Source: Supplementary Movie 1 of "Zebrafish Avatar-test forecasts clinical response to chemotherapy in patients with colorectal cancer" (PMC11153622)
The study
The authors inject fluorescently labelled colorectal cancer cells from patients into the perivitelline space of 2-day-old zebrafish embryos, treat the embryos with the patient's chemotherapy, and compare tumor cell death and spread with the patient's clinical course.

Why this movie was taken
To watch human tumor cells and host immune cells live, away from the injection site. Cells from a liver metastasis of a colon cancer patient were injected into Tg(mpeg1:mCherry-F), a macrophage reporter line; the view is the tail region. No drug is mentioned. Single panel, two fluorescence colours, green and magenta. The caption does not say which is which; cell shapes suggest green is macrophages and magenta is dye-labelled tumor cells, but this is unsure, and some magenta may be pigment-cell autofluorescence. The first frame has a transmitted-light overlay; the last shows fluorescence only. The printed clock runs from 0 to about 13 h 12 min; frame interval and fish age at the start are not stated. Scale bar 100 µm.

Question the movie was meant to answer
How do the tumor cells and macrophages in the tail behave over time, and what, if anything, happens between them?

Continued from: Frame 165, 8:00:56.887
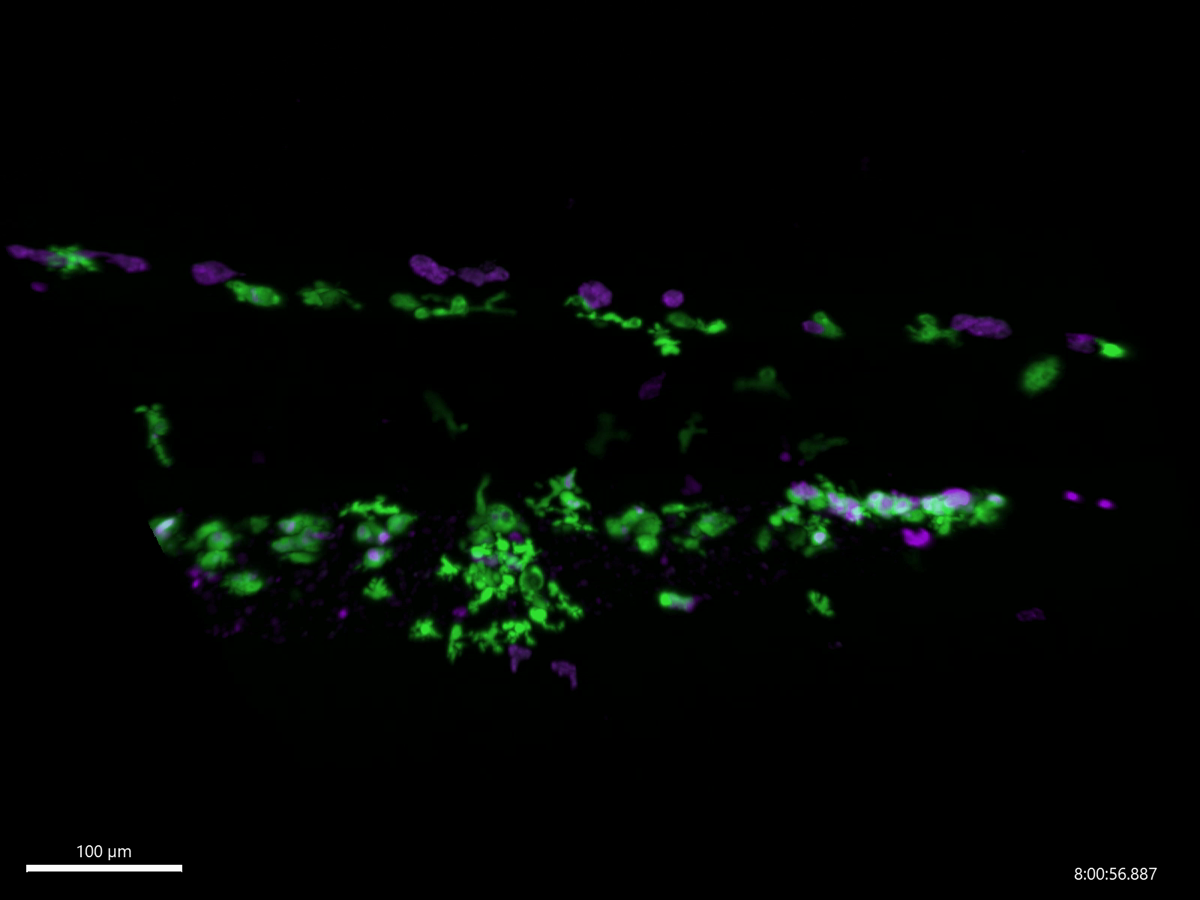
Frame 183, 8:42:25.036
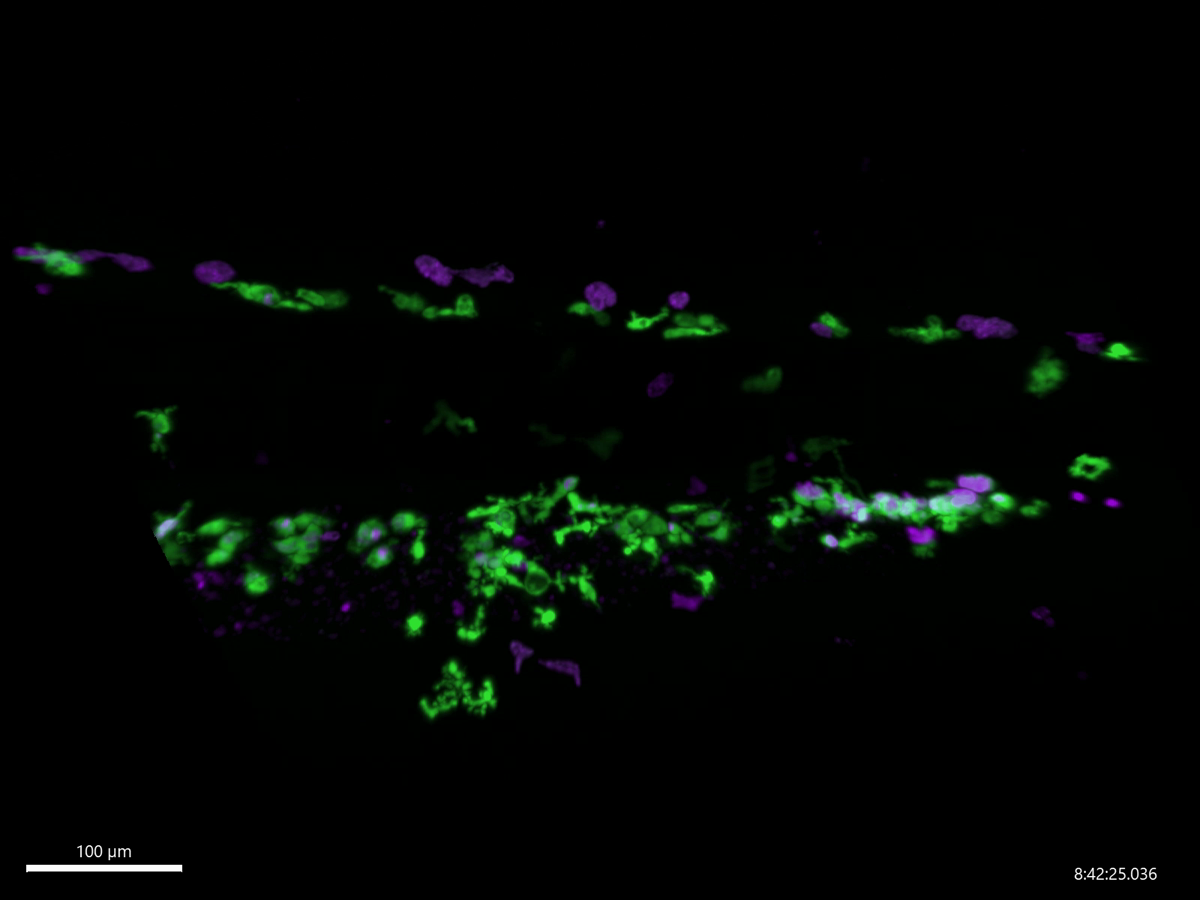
A new tumour cell now arrives at the main cluster. At 8:30 a separate dye-positive cell, about 22 by 11 µm, lies along the cluster's dorsal edge where none lay at 8:28, and by 8:42 it has crept about 20 µm tailward. The cluster beneath does not shrink, so this is neither a shifting member nor a division. The caudal artery runs at this level and carries blood tailward, so probably a circulating cell is rolling or squeezing past.

The macrophage swarm is dispersing, but some of its members leave together. Cells from its ventral edge move about 40 µm into the ventral fin by 8:21, one briefly overlapping a small pigment-like cell, and by 8:42 they have gathered into a tighter branched group. The remaining core loosens but keeps its vacuole-like cell, and the dye-positive patch still sits beside it, so resolution of the swarm does not reflect clearance of that patch.

The angular dye-positive cell is again left bare by 8:35. Another macrophage arrives from the tail tip, touches the posterior bodies from about 8:14, then rounds up just dorsal to them around a dark centre; both bodies remain. The dye-carrying macrophage beneath the cluster keeps its cargo, and the lone cell's travelling piece moves about 25 µm further tailward.

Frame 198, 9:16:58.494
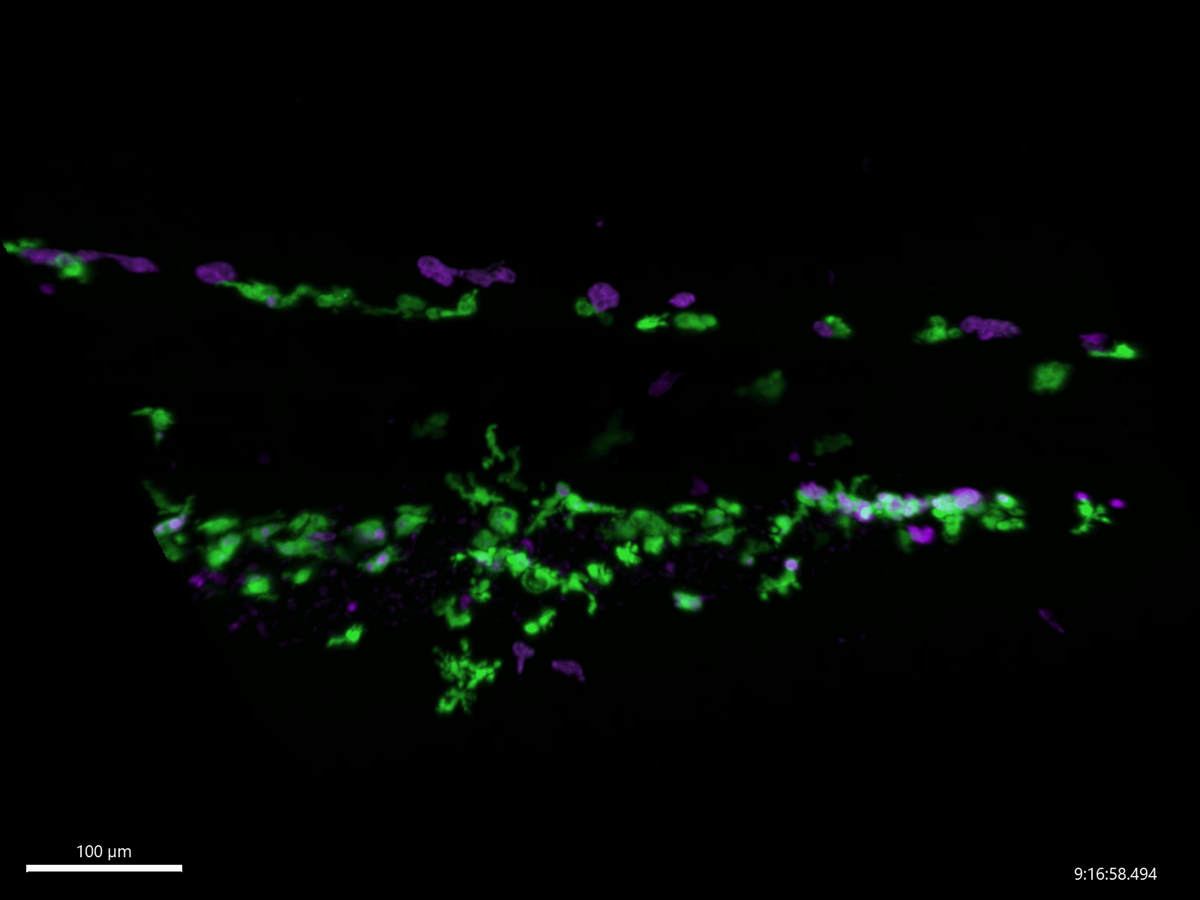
A tumour cell now appears to circulate through the tail and lodge only briefly. The new arrival has left the main cluster's dorsal edge by 8:49, when a dye-positive body shows for one frame about 130 µm nearer the tail tip. At 8:51 a similar dye-positive cell sits in the mid-plexus, posterior to the swarm and about 190 µm headward of the cluster. That order, tailward and then headward, fits travel down the caudal artery and back through the venous plexus, although the passage between stops is not seen. The cell creeps slightly headward while macrophages touch it, stays through 9:05 and is gone by 9:07. No newly loaded macrophage is obvious there, so flow probably freed it before capture. In zebrafish embryos, circulating tumour cells do arrest in this plexus (PMC8222393).

The dye-carrying macrophage beneath the cluster branches and moves about 30 µm anteroventrally with its core. The lone cell's dye piece continues tailward and by 9:12 lies in a small macrophage about 100 µm from its origin. A macrophage again covers the angular dye-positive cell by 9:16, but earlier coverings reversed.

The swarm keeps spreading, sending thin cells toward the notochord. The posterior macrophage abandons its rounded form to probe the two bodies, which persist.

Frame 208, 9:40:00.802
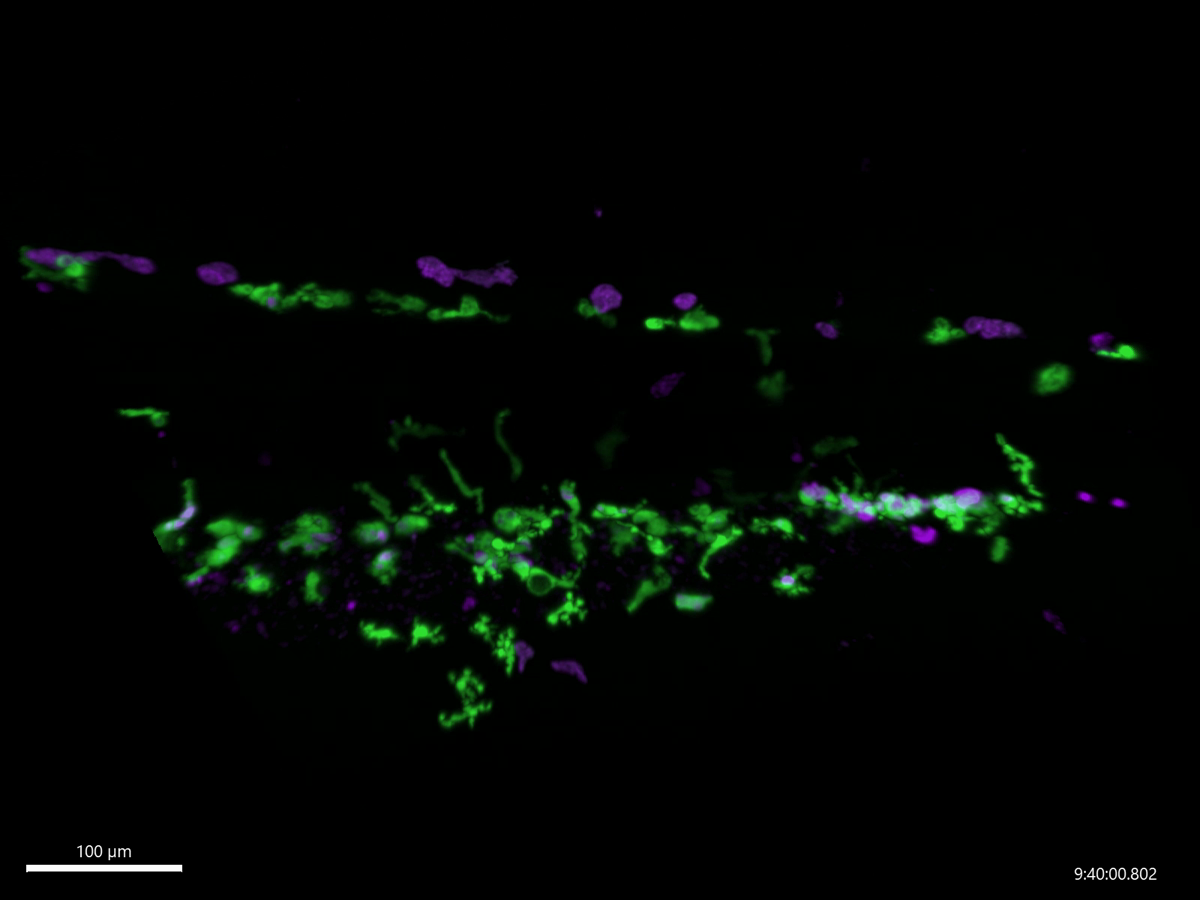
The swarm is still breaking up, with its macrophages now switching from packed lobes to a searching form. From about 9:28, thin cells up to roughly 40 µm long extend dorsally toward the notochord, probably squeezing along vessels or tissue boundaries. This reorganisation without obvious tumour-cell loss suggests that the local cue has faded. A few macrophages remain, including the vacuole-like one; its round centre stays dye-free, so it may hold unlabelled host material or fluid.

In the ventral fin, the macrophage group separates: an arm reaches a pigment-like cell by 9:21, and a distinct macrophage lies on that cell by 9:28, then shifts beside it. A dorsal pigment-like cell is also left bare by 9:21 and persists, so contact there did not mean uptake.

The posterior macrophage leaves the two bodies and reaches the main cluster's end by 9:33; an elongated cell then stretches dorsally there, probably the same one. The dye-carrying macrophage stretches and contracts while retaining its core, and the angular cell stays covered.

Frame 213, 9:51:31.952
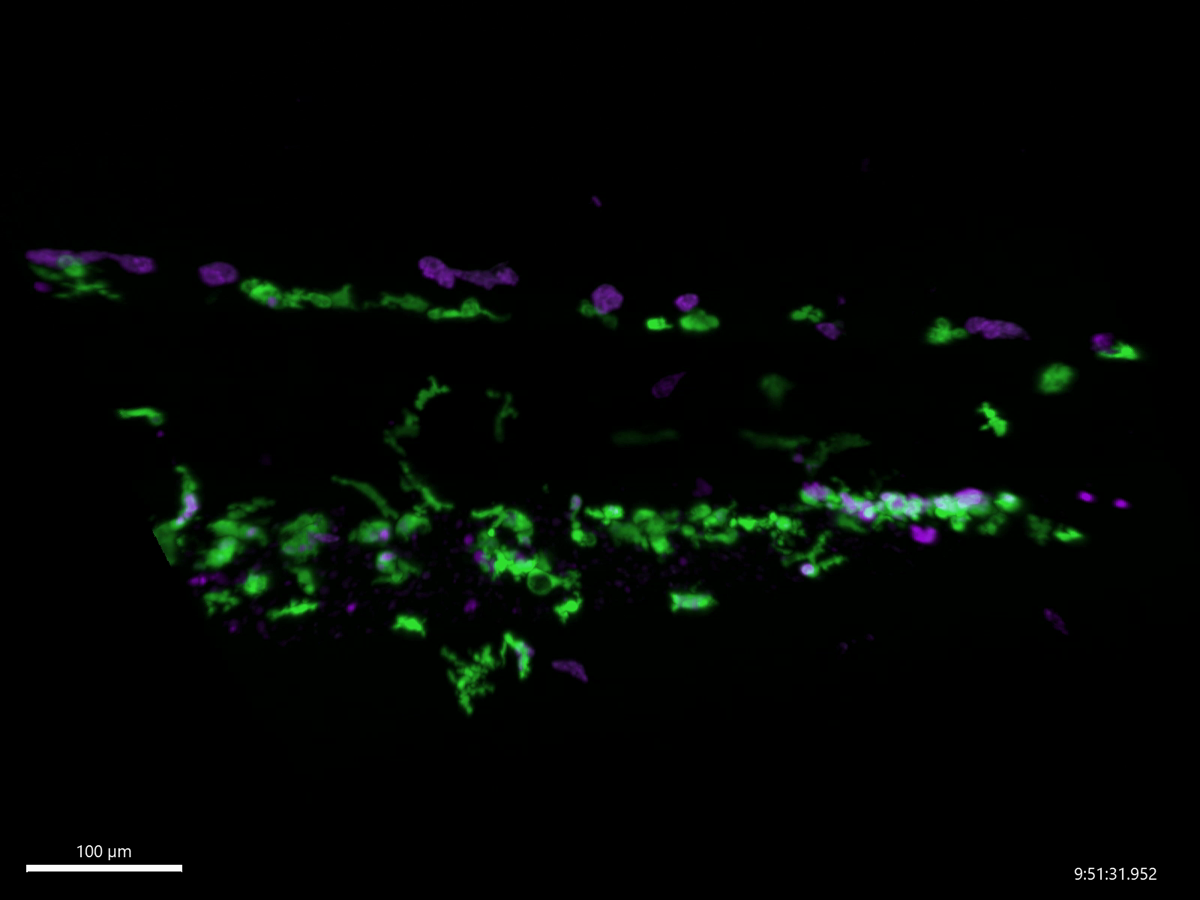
The macrophages are now spreading out from the swarm as individual searchers. One thin cell moves roughly 50 µm dorsally, over the notochord level, and a ventral macrophage heads about 50 µm toward the trunk. At roughly 5 µm/min, this is migration well beyond tissue drift. Two deeper macrophages stretch parallel to the body axis between plexus and notochord, possibly following a vessel. The swarm core opens around a dark gap; its vacuole-like cell and the dye-positive patch remain.

At the posterior end of the main cluster, the elongated macrophage detaches dorsally by 9:42–9:47 and contracts into a compact branched cell. It carries no visible dye, so this contact left no sign of uptake, and both posterior bodies persist.

The dye-carrying macrophage shifts about 15 µm posteriorly with its core, further supporting internalised cargo. In the ventral fin, one macrophage covers the pigment-like cell again by 9:49, but earlier reversals argue against calling this engulfment.

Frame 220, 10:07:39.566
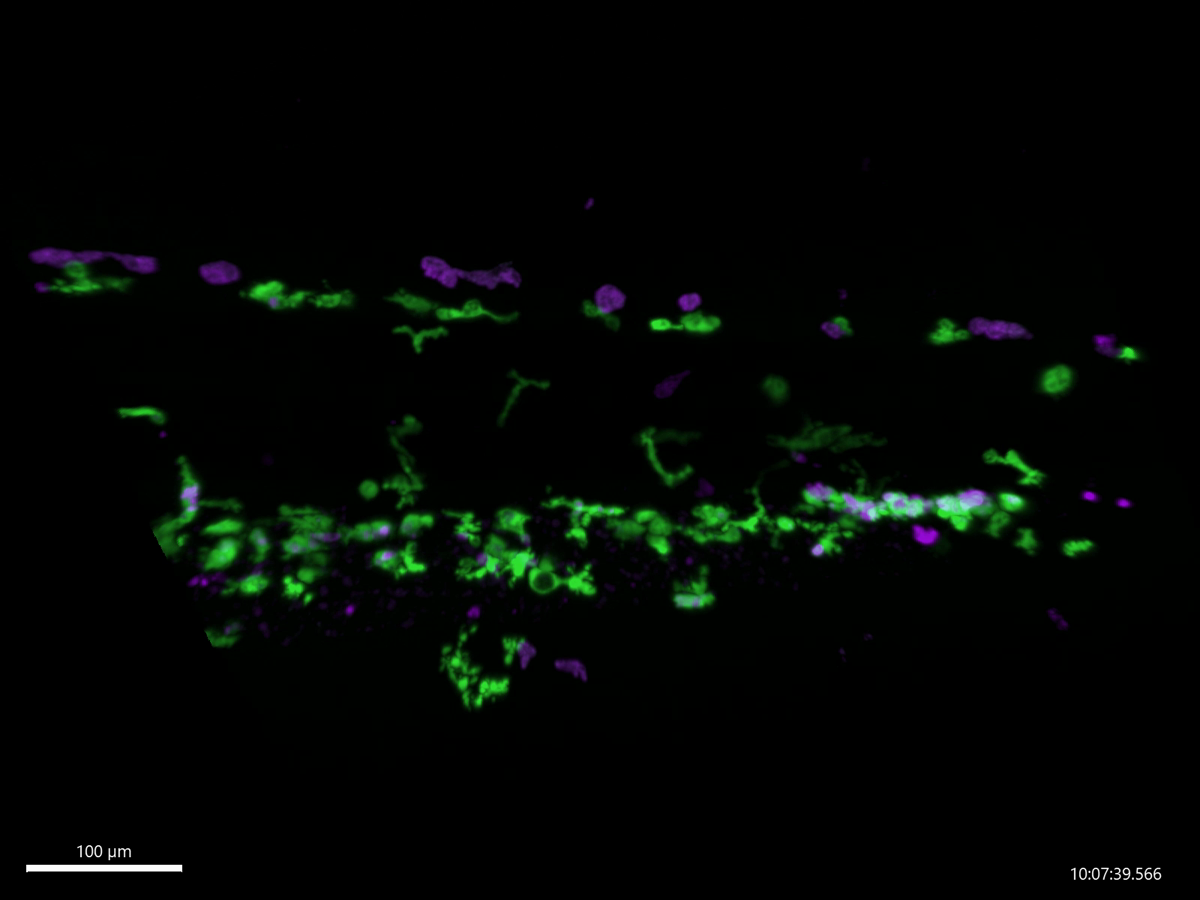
The macrophages dispersing from the swarm are now redistributing along different routes. The leading thin cell continues about 35 µm dorsally, stretched along its path at 10:03, then spreads branches beside the dorsal macrophage row by 10:07, probably pausing to probe. Another extends dorsally from the plexus at 10:03 and has hooked clear of it by 10:07. Near the anterior plexus, a thin cell instead contracts into a round body. One ventral macrophage travels back about 35 µm into the plexus by 10:00, so traffic runs both ways, which fits local surveillance better than one shared attractant.

The pigment-like cell in the ventral fin is bare again by 10:00, confirming that this covering was transient.

The compact macrophage dorsal to the main cluster stretches back and reaches its posterior end, with no visible uptake. Beneath the cluster, the dye-carrying macrophage shifts about 15 µm dorsally with its core. The angular cell remains covered, now for about 50 minutes, making engulfment more plausible but unproven. The main cluster and both posterior bodies persist.

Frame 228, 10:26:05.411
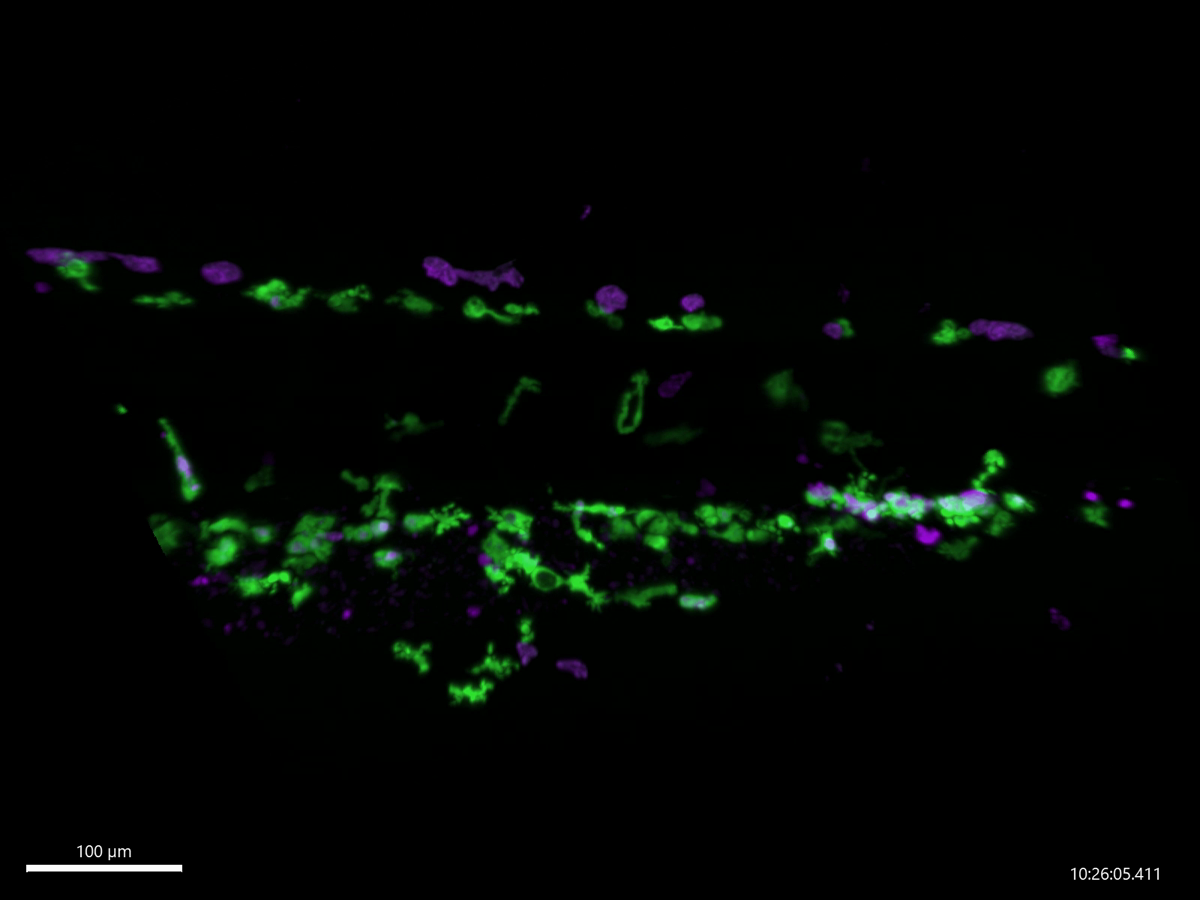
The macrophages leaving the swarm now separate into individual searchers, while a few regroup at its core. The leading thin cell joins the dorsal macrophage row by 10:14, completing a crossing of the notochord level. The hooked cell moves dorsally and by 10:19 forms a loop about 40 µm long that still stands at 10:26. Its centre is dye-free, so it probably wraps host tissue or folds around a boundary rather than holding tumour material. In the ventral fin, the group splits into separate branched cells.

At the core, macrophages draw back against the vacuole-like cell by 10:23, so dispersal is not one-way. The dye-positive patch persists, and a small dye-positive body sits just dorsal to it from 10:14, either a shed fragment or one newly uncovered.

At the anterior edge, a dye-carrying macrophage straightens into a rod and its cargo shifts roughly 15 µm dorsally, favouring internalised material. The angular cell remains covered, now for about 70 minutes. A macrophage revisits the two posterior bodies, which persist, as does the main cluster.

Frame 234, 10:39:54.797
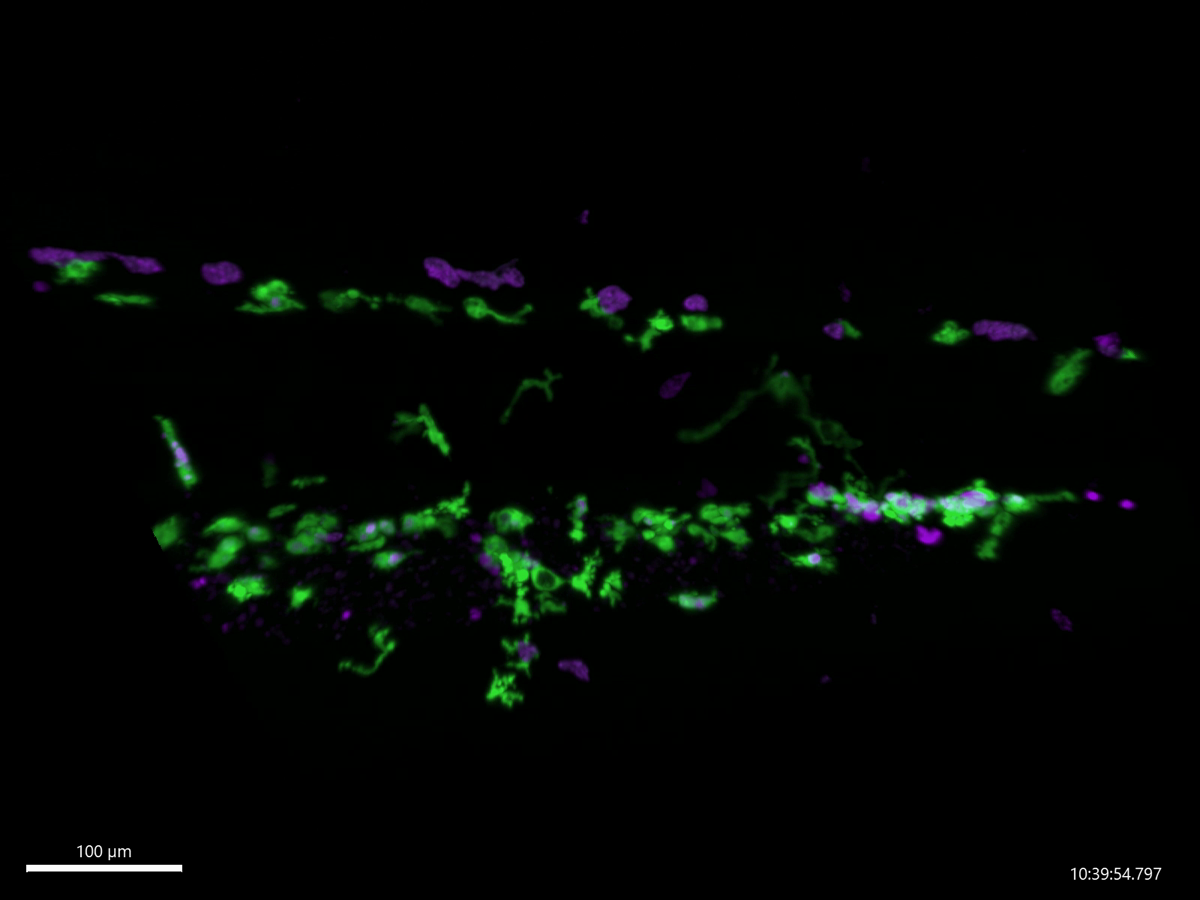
The macrophages keep leaving the swarm one by one and taking up the notochord-level territory, with no sign that tumour cells direct them. The looped macrophage opens into a rod by 10:30, climbs to the dorsal row by 10:37 and spreads branches there by 10:39. Its loop was therefore transient folding during migration, not lasting wrapping of host tissue. A second thin cell rises from the plexus at 10:28, detaches by 10:37 and reaches a dim, deeper macrophage by 10:39, covering nearly 50 µm at about 4 µm/min.

Anterodorsal to the main cluster, previously separate deep macrophages now extend long, fine arms that appear joined, probably following a shared vessel or tissue boundary.

The macrophage beside the two posterior bodies withdraws, then a thin process from the cluster's end stops just short of them; both persist. The dye-carrying rod keeps its cargo, while the swarm core sends new branches ventrally around its unchanged vacuole-like cell. The main cluster shows no visible loss.

